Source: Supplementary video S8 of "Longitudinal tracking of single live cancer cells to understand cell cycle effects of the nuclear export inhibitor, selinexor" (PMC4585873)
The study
The authors follow single live human HT1080 fibrosarcoma cells carrying fluorescent cell cycle indicators (FUCCI) by time-lapse microscopy, to relate drug treatment to cell cycle stage and cell fate. Well-known cell cycle drugs are filmed as standards for comparison with selinexor.

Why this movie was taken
It is one of those standards. Cells are in 500 nM EMD534085 (K5I), an inhibitor of the mitotic motor Kinesin-5. Fluorescence is overlaid on phase-contrast. The red probe (mKO2-hCdt1 fragment) marks G1-phase nuclei; the green probe (mAG-hGeminin fragment) accumulates from S-phase and is normally degraded at anaphase; both together look yellow and normally mean early S-phase. The cell to follow is in the centre of the field and was in G1-phase when treated. Single panel; one frame about every 10 min; the printed clock runs from 0 to 33 h. No scale is given.

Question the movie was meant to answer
How does a cell treated with this inhibitor behave over time, in its shape, its FUCCI colours and its fate?

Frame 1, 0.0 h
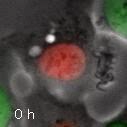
The system is an HT1080 fibrosarcoma cell whose nucleus reports the activity of its cell cycle ubiquitin ligases. In G1, APC/C-Cdh1 destroys the Geminin fragment while the Cdt1 fragment builds up. From S-phase, SCF-Skp2 removes the Cdt1 fragment and Geminin accumulates, until APC/C normally destroys it at anaphase. The drug hits a motor needed only later: Kinesin-5 crosslinks antiparallel microtubules and slides them apart, separating the spindle poles. In other cells its loss leaves a monopolar spindle, and the spindle checkpoint then restrains APC/C. The experiment asks whether this cell reaches mitosis, how long it is held there, and whether it divides, dies or slips out undivided.

The central cell is now in G1: its single, smooth oval nucleus is filled with mKO2-hCdt1 and shows no obvious Geminin signal. The intact nuclear outline and spread, low-contrast cytoplasm fit an attached interphase cell, which should not yet need Kinesin-5. The dark, winding threads to one side of the nucleus are probably ruffles or folds of thin membrane at the cell margin, since an untreated HT1080 cell in a companion movie carries similar ones, though cell borders are hard to trace here. Neighbours at the field edges carry mAG-hGeminin and another carries hCdt1, so the population is unsynchronised and cells will meet the mitotic block at different times.

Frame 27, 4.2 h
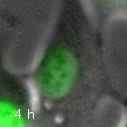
The cell has left G1 and entered S-phase, so EMD534085 did not stop it at this transition, as expected for a drug whose target works in mitosis. The hCdt1 signal is already weakening at 0.7 h. By 1.5 h the nucleus holds a dim mixture of both probes, and by about 2 h Geminin alone is evident, then builds up through 4.2 h.

The mixed state is dim because most of the Cdt1 fragment is gone before much Geminin has accumulated. Probably CDK2 activity and Emi1 have shut off APC/C-Cdh1, sparing newly made Geminin, while SCF-Skp2 clears the Cdt1 fragment. Destruction is fast, whereas Geminin depends on steady synthesis, hence its slower climb.

The nucleus stays intact and oval and the cell remains flat, so it is still in interphase. The neighbour with much stronger Geminin is probably further along, in late S or G2, and may meet the Kinesin-5 block sooner.

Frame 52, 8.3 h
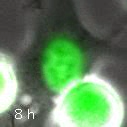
The tracked cell is moving on through S-phase, perhaps toward G2, with APC/C still off: its nuclear Geminin climbs steadily and no hCdt1 signal returns. The nucleus keeps its intact oval outline and the cell stays flat, so it still has no spindle for EMD534085 to disrupt. FUCCI cannot separate late S from G2.

The drug's target phase has now arrived for its neighbours. A Geminin-rich cell that came alongside from about 4.6 h still has a sharply bounded nucleus at 7.0 h. By 7.2 h Geminin has spread through its whole body, so its nuclear envelope has broken down; its edges pull straight and bright from 7.3 h, and it is a refractile ball by 8.0 h. This is mitotic entry: CDK1 probably loosens adhesions while cortical actomyosin tension rounds the cell. Another neighbour, partly in view and probably the Geminin-rich cell I pointed out earlier, shows a rounded edge from about 6.2 h and still holds Geminin at 8.3 h. If it is one cell throughout, two hours without Geminin loss suggests a checkpoint hold on APC/C-Cdc20, though its spindle cannot be seen.

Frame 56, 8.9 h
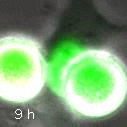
The drug-treated neighbours stay in mitosis while the tracked cell remains in interphase beside them. The cell whose nuclear envelope broke down at about 7.2 h is still a single sphere 1.7 h later, and the other, now mostly in view, has probably been round for more than 2.5 h. Neither shows a cleavage furrow or obvious Geminin loss, strengthening the case that the spindle checkpoint is holding APC/C-Cdc20 off. The longer-held one already shows a little hCdt1 signal over its Geminin, while the tracked nucleus shows none. Their spindles cannot be seen, so monopolarity remains an inference from Kinesin-5 inhibition.

Both rounded cells come to press against the tracked cell, and one now overlaps much of its nucleus. Mitotic cells have weakened adhesions and typically hang on by retraction fibres, so cell movements or contact could probably shift them easily. The tracked cell itself has not rounded: its Geminin is still concentrated in the visible part of the nucleus, consistent with late S or G2. Its nucleus looks narrower, but overlap alone could explain this, so it is not evidence of mitotic entry.

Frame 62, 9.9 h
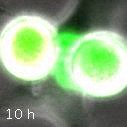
The two neighbours are still held in mitosis, now for about 2.7 h and probably 3.7 h. Unperturbed human cells typically finish in about an hour, as an untreated HT1080 cell in a companion movie does, so this fits a Kinesin-5 block. Each remains one smooth sphere with no furrow, and Geminin persists, as expected if APC/C-Cdc20 is still restrained.

The longer-held neighbour now carries a clear mixed signal, and the more recently rounded cell has about a third as much hCdt1, rising since about 8.6 h. mKO2-hCdt1 is therefore returning without Geminin loss, probably because its SCF-Skp2-dependent destruction weakens during long mitosis while synthesis continues. In other cells Cdt1 itself begins to accumulate in M phase (PMC4370595), so this does not mean S-phase. The phase halo cannot explain it: the two cells differ although both are bright, and the tracked nucleus between them stays free of hCdt1.

The tracked cell is still in interphase, late S or G2: its Geminin stays in a non-refractile nucleus. The rounded cells draw closer and cover both its sides, so its pinched outline could reflect overlap, compression or both.

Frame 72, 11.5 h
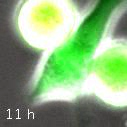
The tracked cell has now entered mitosis, roughly 10 h after leaving G1. An untreated cell in a companion movie takes nearly 8 h over the same stretch, so EMD534085 does not block S or G2, although two single cells cannot exclude a small delay. At 11.4 h Geminin is still confined to a sharply bounded nucleus, but by 11.5 h it fills the whole cell out into its long arm. The nuclear envelope has therefore broken down, probably through CDK1 phosphorylation of lamins and pores, releasing the probe without destroying it. The cell's edges had begun drawing in by about 11.1 h and are now brighter and straighter, an early stage of rounding with tapered ends still extended. It must next build a spindle without Kinesin-5.

Both neighbours remain undivided spheres, after about 4.3 h and probably 5.3 h. Their hCdt1 has climbed steadily, and the longer-held cell still has over twice as much. The tracked cell, just entering mitosis, has none. This strengthens the case that the Cdt1 fragment accumulates during mitotic arrest while Geminin persists.

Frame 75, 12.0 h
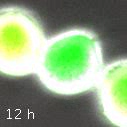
The tracked cell draws itself into a rounded body within about half an hour of nuclear envelope breakdown, so Kinesin-5 inhibition leaves this cortical step intact. Its short tapered end is gone and its body already refractile by 11.7 h. The long arm goes last: it thins to a stalk with a swollen, Geminin-containing tip, shortens by 11.9 h and is absorbed by 12.0 h. The body is still slightly drawn out toward the neighbour it touches. This fits loss of adhesion at the tip, with actomyosin tension probably pulling the cytoplasm back into the body. Geminin stays strong throughout, so APC/C has not yet begun destroying it, as expected this early in mitosis even without a drug.

Both neighbours remain undivided after about 4.8 h and probably 5.8 h. The tracked cell is now an internal control: it has a similar bright halo but shows Geminin alone, while the mixed signal is strongest in the longest-held cell. That graded pattern makes a halo artefact unlikely and supports hCdt1 accumulating with time in mitosis.

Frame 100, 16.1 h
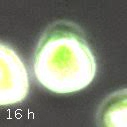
The tracked cell is held in mitosis about 4.6 h after nuclear envelope breakdown, still one rounded body with no furrow, as expected if Kinesin-5 inhibition keeps the spindle checkpoint active. It keeps a taper toward its neighbour and pushes out a brief conical bulge at 12.5 h, becoming a true sphere only by about 14 h. Its spindle remains invisible.

The cell now repeats its neighbours' probe shift. hCdt1 starts to rise at about 12.8 to 13.2 h, some 1.5 h into mitosis, and climbs steadily, so that mixed signal is plain by 14.8 to 15.4 h, a little over 3 h in. The more recently rounded neighbour began its rise after a similar 1.5 h, so hCdt1 probably accumulates with time in arrest as synthesis outruns its weakened destruction. Geminin remains strong, so there has been no anaphase-like clearance. The longest-held neighbour, at probably 10 h, is strongly mixed and still undivided.

A faint, broad dome swells from the tracked cell at 15.6 h, is largest at about 15.8 h and is already shrinking at 16.1 h. It is probably a bleb, where membrane has detached from the cortex under pressure. It could precede death or slippage, but a similar pale rim on the cell at the field edge, on the same side, calls for caution.

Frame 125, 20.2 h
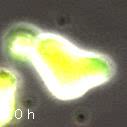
The tracked cell stays undivided but loses the stable round shape of mitotic arrest. The dome I noted at 16.1 h was a passing event, since the cell is a smooth sphere again by 16.7 h and still at 17.6 h. From 17.7 h, about 6.2 h after nuclear envelope breakdown, it puts out a stalk toward its neighbour and then draws out lengthwise. By 20.2 h its body is elongated and angular, with a bulbous lobe at one end that may belong to it or to a touching cell. The neighbour sends out broad lobes from about 17.2 h, so instability follows long arrest in both, although contact obscures who owns some arms between them.

Lobes that come and go within tens of minutes suggest that cortical actomyosin has become uneven, squeezing cytoplasm into weak spots. A Taxol-treated cell in a companion movie also elongates after a few hours of arrest, so this is not peculiar to losing Kinesin-5. The cell remains refractile, not flat. Geminin persists while hCdt1 roughly doubles relative to it over this interval, arguing against completed slippage or anaphase-like APC/C activation. Early slippage, a failed furrowing attempt or the approach of death all remain possible.

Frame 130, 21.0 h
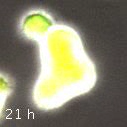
About 9.5 h after nuclear envelope breakdown, the tracked cell is still undivided and its cortex keeps changing shape without settling into a division. The arm with the Geminin-rich tip broadens into the body by about 20.6 h, while another corner pushes out into a blunt lobe that is distinct by 21.0 h. Such shifting bulges fit cytoplasm being squeezed between weak and strong regions of actomyosin cortex. A furrow driven by anaphase would more likely cut one stable plane, and none forms.

The terminal bulb becomes a compact, sharp-edged sphere, though a focus change could contribute. It keeps both probes and stays joined as the whole mass swings round, so it is mechanically coupled to the body, as a large bleb or an adhering cell would be. The swing suggests weak attachment to the substrate.

Strong mixed signal and refractile edges persist throughout. Geminin has not been cleared and the cell has not flattened, so slippage is not evident; nor has it fragmented, so death is not established.

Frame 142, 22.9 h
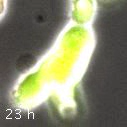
About 11.4 h after nuclear envelope breakdown, the tracked cell is still undivided, but it may be starting to spread again. From about 21.3 h one lower lobe gains a pale, weakly refractile fringe, which widens by 22.9 h into thin cytoplasm flanking a stubby stalk. Unlike the earlier lobes it persists and grows for over an hour, so it is more probably a new lamella than a bleb, though an underlying cell is possible. Regained adhesion would fit early slippage, in which CDK1 activity falls despite the checkpoint. Persistent Geminin argues against full APC/C activation.

The terminal bulb probably belongs to this cell: a Geminin-containing neck joins it to the body at 22.3 to 22.6 h. By 22.9 h the neck is no longer distinct, so it may have shortened or pinched.

Geminin now dominates the thinner ends, with mixed signal in the thick centre. hCdt1 may be gathering on central chromatin, but thickness and halo could produce the same pattern; no nucleus is discernible.

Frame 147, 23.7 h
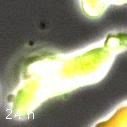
The tracked cell is still undivided about 12.2 h after nuclear envelope breakdown, but it now throws out and withdraws protrusions rather than spreading steadily. The pale fringe I read as a probable lamella largely vanishes between 23.1 and 23.2 h, so it was not lasting re-adhesion. A new thin, Geminin-containing fan emerges from the opposite flank by 23.6 h and widens by 23.7 h. This could be a lamella or a broad bleb; switching sides suggests unstable cortical contractility with patchy adhesion.

The terminal bulb did not pinch off: it collapses into thin, Geminin-rich lobes by 23.1 h, with a neck still joining it to the body, then draws out lengthwise. Geminin and mixed signal persist in the refractile body, so neither completed slippage nor death is established.

Other cells appear and vanish beside it within single frames, so they are probably loosely attached or drifting. One is strongly lobed and hCdt1-rich, perhaps dying, but its history is unseen.

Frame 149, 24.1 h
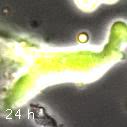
About 12.6 h after nuclear envelope breakdown, the tracked cell is stretching out and spreading at one end, still without dividing. The thin fan persists and reaches farther from the body by 23.9 h, with granular, weakly refractile material beside it by 24.1 h. If that material belongs to this cell, it is regaining adhesion, as expected in early slippage when CDK1 activity declines. The fan's outer edge is out of view, however, so another cell could contribute.

At the opposite end, the collapsed bulb becomes a curved, Geminin-rich arm with a rounded tip, probably filled by cytoplasm pushed from the body. Part of the body looks less mixed as the cell elongates, so thickness or halo probably influences that signal. Geminin remains strong, arguing against full APC/C activation, and no nucleus has visibly re-formed, so slippage remains unproven.

A shrunken, dark granular fragment and a small probe-containing sphere drift in, probably remnants of dying cells elsewhere; their origin is unseen.

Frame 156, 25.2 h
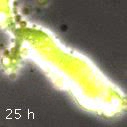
About 13.7 h after nuclear envelope breakdown, the tracked cell is pulling its extensions back into one thick, undivided body while its ends bleb. The thin fan is lost by about 24.4 h, so the spreading I read at 24.1 h was not lasting re-adhesion, which weakens the case for slippage. The lower arm turns from a smooth extension into a lumpy cluster by 24.7 to 24.9 h, then thins to a beaded strand.

At the opposite end, the curved arm gives way to a lobed skirt by 24.7 h and a round bleb at 25.0 h, largely gone by 25.2 h. Such turnover fits a contractile cortex repeatedly losing and regaining hold of the membrane.

Small spheres, some carrying probe, gather around the beaded end. They may be shed blebs, an early sign of apoptosis, or debris from a dying neighbour. The body is still intact and refractile with Geminin and strong mixed signal, and no nucleus is discernible, so death looks more likely than before but is not established.

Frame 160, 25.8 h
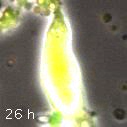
The tracked cell, about 14.3 h after nuclear envelope breakdown, remains undivided, but its main body becomes smoother and more spindle-shaped instead of breaking up. The lumps along one flank at 25.2 h are largely gone by 25.7 h, so the blebbing I noted has not progressed steadily, which weakens the case for imminent death.

Its Geminin-rich end is drawn into a long neck by 25.4 to 25.5 h, then shortens and tapers as the whole body swings round. The neck keeps it joined to a beaded cluster, which probably acts as a tether and may include neighbour remnants. Weak substrate attachment, with pulling by that contact or by the cell's own cortex, could explain the swing.

A pale margin persists along one flank from 25.4 h and could be thin cytoplasm, but earlier fringes proved transient. Geminin and mixed signal stay strong, no furrow or re-formed nucleus appears, and slippage remains unproven. Dark spheres nearby are probably debris of unseen origin.

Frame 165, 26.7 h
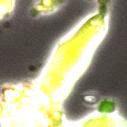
The tracked cell is still undivided about 15.2 h after nuclear envelope breakdown, and is neither breaking up nor settling down to spread. Its thick body stays smooth and refractile with strong Geminin and mixed signal. No furrow or re-formed nucleus appears, so the cell has reached neither a visible division nor a proven slippage. The pale margin on its flank is gone by about 26.2 h, another transient fringe rather than lasting adhesion.

The body tilts quickly between 26.0 and 26.3 h as its lower end parts from a refractile neighbour capped by a Geminin-containing sphere. Meanwhile the Geminin-rich neck narrows to a thin strand and the adjoining flank straightens by 26.5 to 26.7 h. This suggests tension along a cell held mainly at its ends, from its own actomyosin, from attached cells pulling, or both.

A large, speckled, strongly refractile mass moves in from about 26.2 h and touches the lower end by 26.7 h. It is probably a blebbing, dying cell, but its history is unseen.

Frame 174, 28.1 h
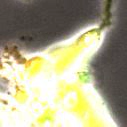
The tracked cell, about 16.6 h after nuclear envelope breakdown, is still undivided and is being gathered into a clump of rounded, probably dying cells. It briefly separates from the speckled mass at 27.0 to 27.1 h, then rejoins it by 27.3 h. By 28.1 h the mass and the large round cell below have merged optically with its lower end, leaving that border untraceable.

The body tilts over and its free part shortens while the strand at the opposite end lengthens and becomes knobbly. This fits a weakly attached cell pulled between clump and tether, though its own cortical contraction could contribute. A pale flank margin returns from 27.6 h, but earlier ones did not last.

The speckled mass develops dark, hCdt1-rich beads at its edge, consistent with apoptotic fragmentation. The tracked cell's visible body remains smooth and refractile, with Geminin and mixed signal and no discernible nucleus, so neither its own death nor slippage is established; clump brightness limits reading of the lower end.

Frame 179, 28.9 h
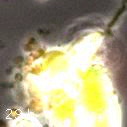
The tracked cell, about 17.4 h after nuclear envelope breakdown, is still undivided and remains caught in the clump, where neighbouring material is breaking up. At its junction with the speckled mass, a probe-rich lobe swells into a smooth sphere by 28.4 h and is no longer distinct at 28.6 h, but a smaller dome stands at the junction again by 28.8 to 28.9 h. Such filling, collapse and apparent refilling fits a bleb; which cell made it is unclear. Separate, smooth, hCdt1-rich spheres lie beside the mass at 28.6 to 28.8 h, supporting apoptotic fragmentation there.

The tracked body swings nearly level by 28.6 h, then tilts back into a short wedge. Its beaded strand kinks, then straightens by 28.9 h, so the tether probably goes slack and is pulled taut again as the clump moves.

Geminin and mixed signal persist, with no furrow or discernible nucleus. Faint arcs and a diffuse hCdt1 haze at 28.9 h could be thin membrane or an out-of-focus cell drifting past, so they are not evidence of re-spreading. The tracked cell's own death remains unproven.

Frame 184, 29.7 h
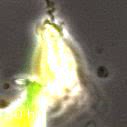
About 18.2 h after nuclear envelope breakdown, the tracked cell is still undivided, and it lengthens and emerges partly from the clump rather than fragmenting with it. Its short wedge draws out between 29.3 and 29.6 h, then swings nearly upright by 29.7 h, leaving most of the hCdt1-rich beads behind. That separation suggests the beads came mainly from the dying neighbour, although the cells' merged borders make ownership uncertain. The beaded strand still marks the tracked cell's tip, where small spheres swell at 29.4 to 29.6 h and are gone by 29.7 h, probably blebs or attached debris.

A pale margin lines one flank from 29.1 h and by 29.7 h continues into a granular, ruffled skirt at the broad base. This could be thin cytoplasm regaining adhesion, as in slippage, but earlier fringes retracted and the skirt may include neighbour remnants. Geminin and mixed signal persist as lengthwise streaks, with no furrow or discernible nucleus, so its fate remains open.

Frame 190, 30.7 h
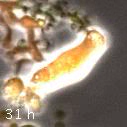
About 19.2 h after nuclear envelope breakdown, the tracked cell is still undivided, but hCdt1 now visibly dominates, with the clearest change between 30.1 and 30.4 h. This is a steep step in a long drift, not a sudden switch: where neither probe is saturated, hCdt1 has gained on Geminin throughout the arrest and was already slightly ahead by about 29 h. Now its lead grows by about half within an hour, as the body becomes less refractile and the underlying balance shows. The step could mean late APC/C activation, as in slippage, or selective loss of Geminin during death.

Death now looks more likely than slippage. The ruffled skirt is gone by 29.9 h, as the earlier fringes were, and the cell frees itself from the clump by 30.1 h as a narrower body with spheres swelling at its tip, flank and base. Lumps persist at the base, while the granular body neither spreads nor shows a re-formed nucleus. It has not fragmented, so death is unproven.

Beside it, an hCdt1-rich neighbour collapses from a smooth, lobed body at 30.1 h into branched, beaded strands by 30.7 h. This resembles apoptotic disintegration, and suggests that hCdt1 dominance can accompany dying here without meaning healthy G1.

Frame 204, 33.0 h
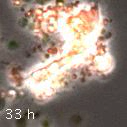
The tracked cell now almost certainly dies without dividing, though it merges with dying neighbours as it does so. At 31.0 h it is still one long body with beads gathering at both ends. By 31.5 h the body is much narrower and its probe signal duller, suggesting cytoplasm lost to blebs or leaking out. By 31.9 h its smooth outline has given way to a lumpy bridge between two masses of spheres, and by 33.0 h only a thin hCdt1-rich streak runs along that bridge, among shed spheres. Over these last two hours both probes fade in the clump, Geminin more than hCdt1, as general loss from dying cells would produce. This rapid breakup after hours of blebbing fits apoptosis, with caspase-driven actomyosin contraction cutting the cell into fragments. The mass that joins at 31.5 h was already blebbing, so not every sphere is the tracked cell's.

Death comes roughly 20 h after nuclear envelope breakdown. No furrow, lasting re-spreading or re-formed nucleus was seen, so death during mitotic arrest is likeliest, and the authors' legend gives that fate. In other cells, Mcl-1 loss during arrest lowers the apoptotic threshold (PMC4868679). The late hCdt1 dominance therefore probably accompanied dying rather than a return to G1, though brief slippage cannot be excluded.

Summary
FUCCI probes report ubiquitin ligase activity: APC/C-Cdh1 removes Geminin in G1, and SCF-Skp2 removes the Cdt1 fragment from S-phase. Kinesin-5 normally pushes spindle poles apart, so its inhibitor should matter only in mitosis.

The tracked cell leaves G1 despite the drug, switching from hCdt1 to Geminin between about 0.7 and 2 h. It stays flat through S/G2, then its nuclear envelope breaks down at about 11.5 h, and it has rounded up by 12.0 h. Geminin persists without a furrow, consistent with a spindle checkpoint hold on APC/C-Cdc20, though the spindle is never seen. hCdt1 begins to return at about 13 h, and mixed signal is plain by about 14.8 h.

From 17.7 h the cell elongates, then blebs and makes transient protrusions. hCdt1 keeps gaining on Geminin and clearly dominates from 30.4 h. The cell narrows by 31.5 h and breaks into beads by 31.9 to 33.0 h, merging with dying neighbours. Death comes roughly 20 h after mitotic entry. Times follow the frame labels; the printed clock advances an hour every six frames, so true times run about 2.5% longer.

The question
The movie answers most of the question. Shape: the cell is flat until about 11 h, rounded from 12.0 h and fully spherical by about 14 h, then elongated and unstable from 17.7 h. FUCCI: hCdt1 in G1 (0.0 h) gives way to Geminin alone (about 2 to 12.5 h), then to a mixed signal that builds during arrest and so does not mean S-phase here, and finally to hCdt1 dominance (from 30.4 h). Fate: it never visibly divides and almost certainly dies (31.5 to 33.0 h).

Whether it dies still in mitosis is only partly answered. Long arrest is likely, and is the authors' reading, but brief slippage cannot be excluded, because refractile brightness hides the chromatin and clumping blurs cell borders.

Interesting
1. hCdt1 starts rising about 1.5 h after mitotic entry in the tracked cell and one neighbour, is also present in a longer-held neighbour, and rises in a Taxol-arrested cell in a companion movie. Steady synthesis with weakened SCF-Skp2 destruction would explain it; the original FUCCI Cdt1 fragment (30/120) is an SCF-Skp2 reporter, unlike the later CUL4-sensitive version (PMC10958192). The rise is clear, since cells of similar brightness differ by time in mitosis; the mechanism is a guess. Testing: block synthesis with cycloheximide, inhibit or deplete Skp2, or mutate the probe's Cy motif during arrest.

2. The cell loses its round shape at about 17.7 h but keeps Geminin for roughly 12 h more, while protrusions come and go. The Taxol-arrested cell also elongates, after about 3.4 h, so this is not specific to Kinesin-5. Cortical tension may decay or become uneven before checkpoint release, or slow cyclin B1 loss may drive it. The shape change is clear, the cause a guess. Testing: image cyclin B1, myosin II and histone reporters, and hold the arrest with an APC/C inhibitor.

3. hCdt1 gains on Geminin throughout arrest, then steeply from about 30.1 h, one to two hours before breakup. The final step could be late APC/C activity or selective Geminin loss in dying cells. I am unsure, as saturation hides how much Geminin the thick body held before. Testing: repeat with unsaturated separate channels, and add a caspase reporter, caspase inhibitor or proteasome inhibitor.

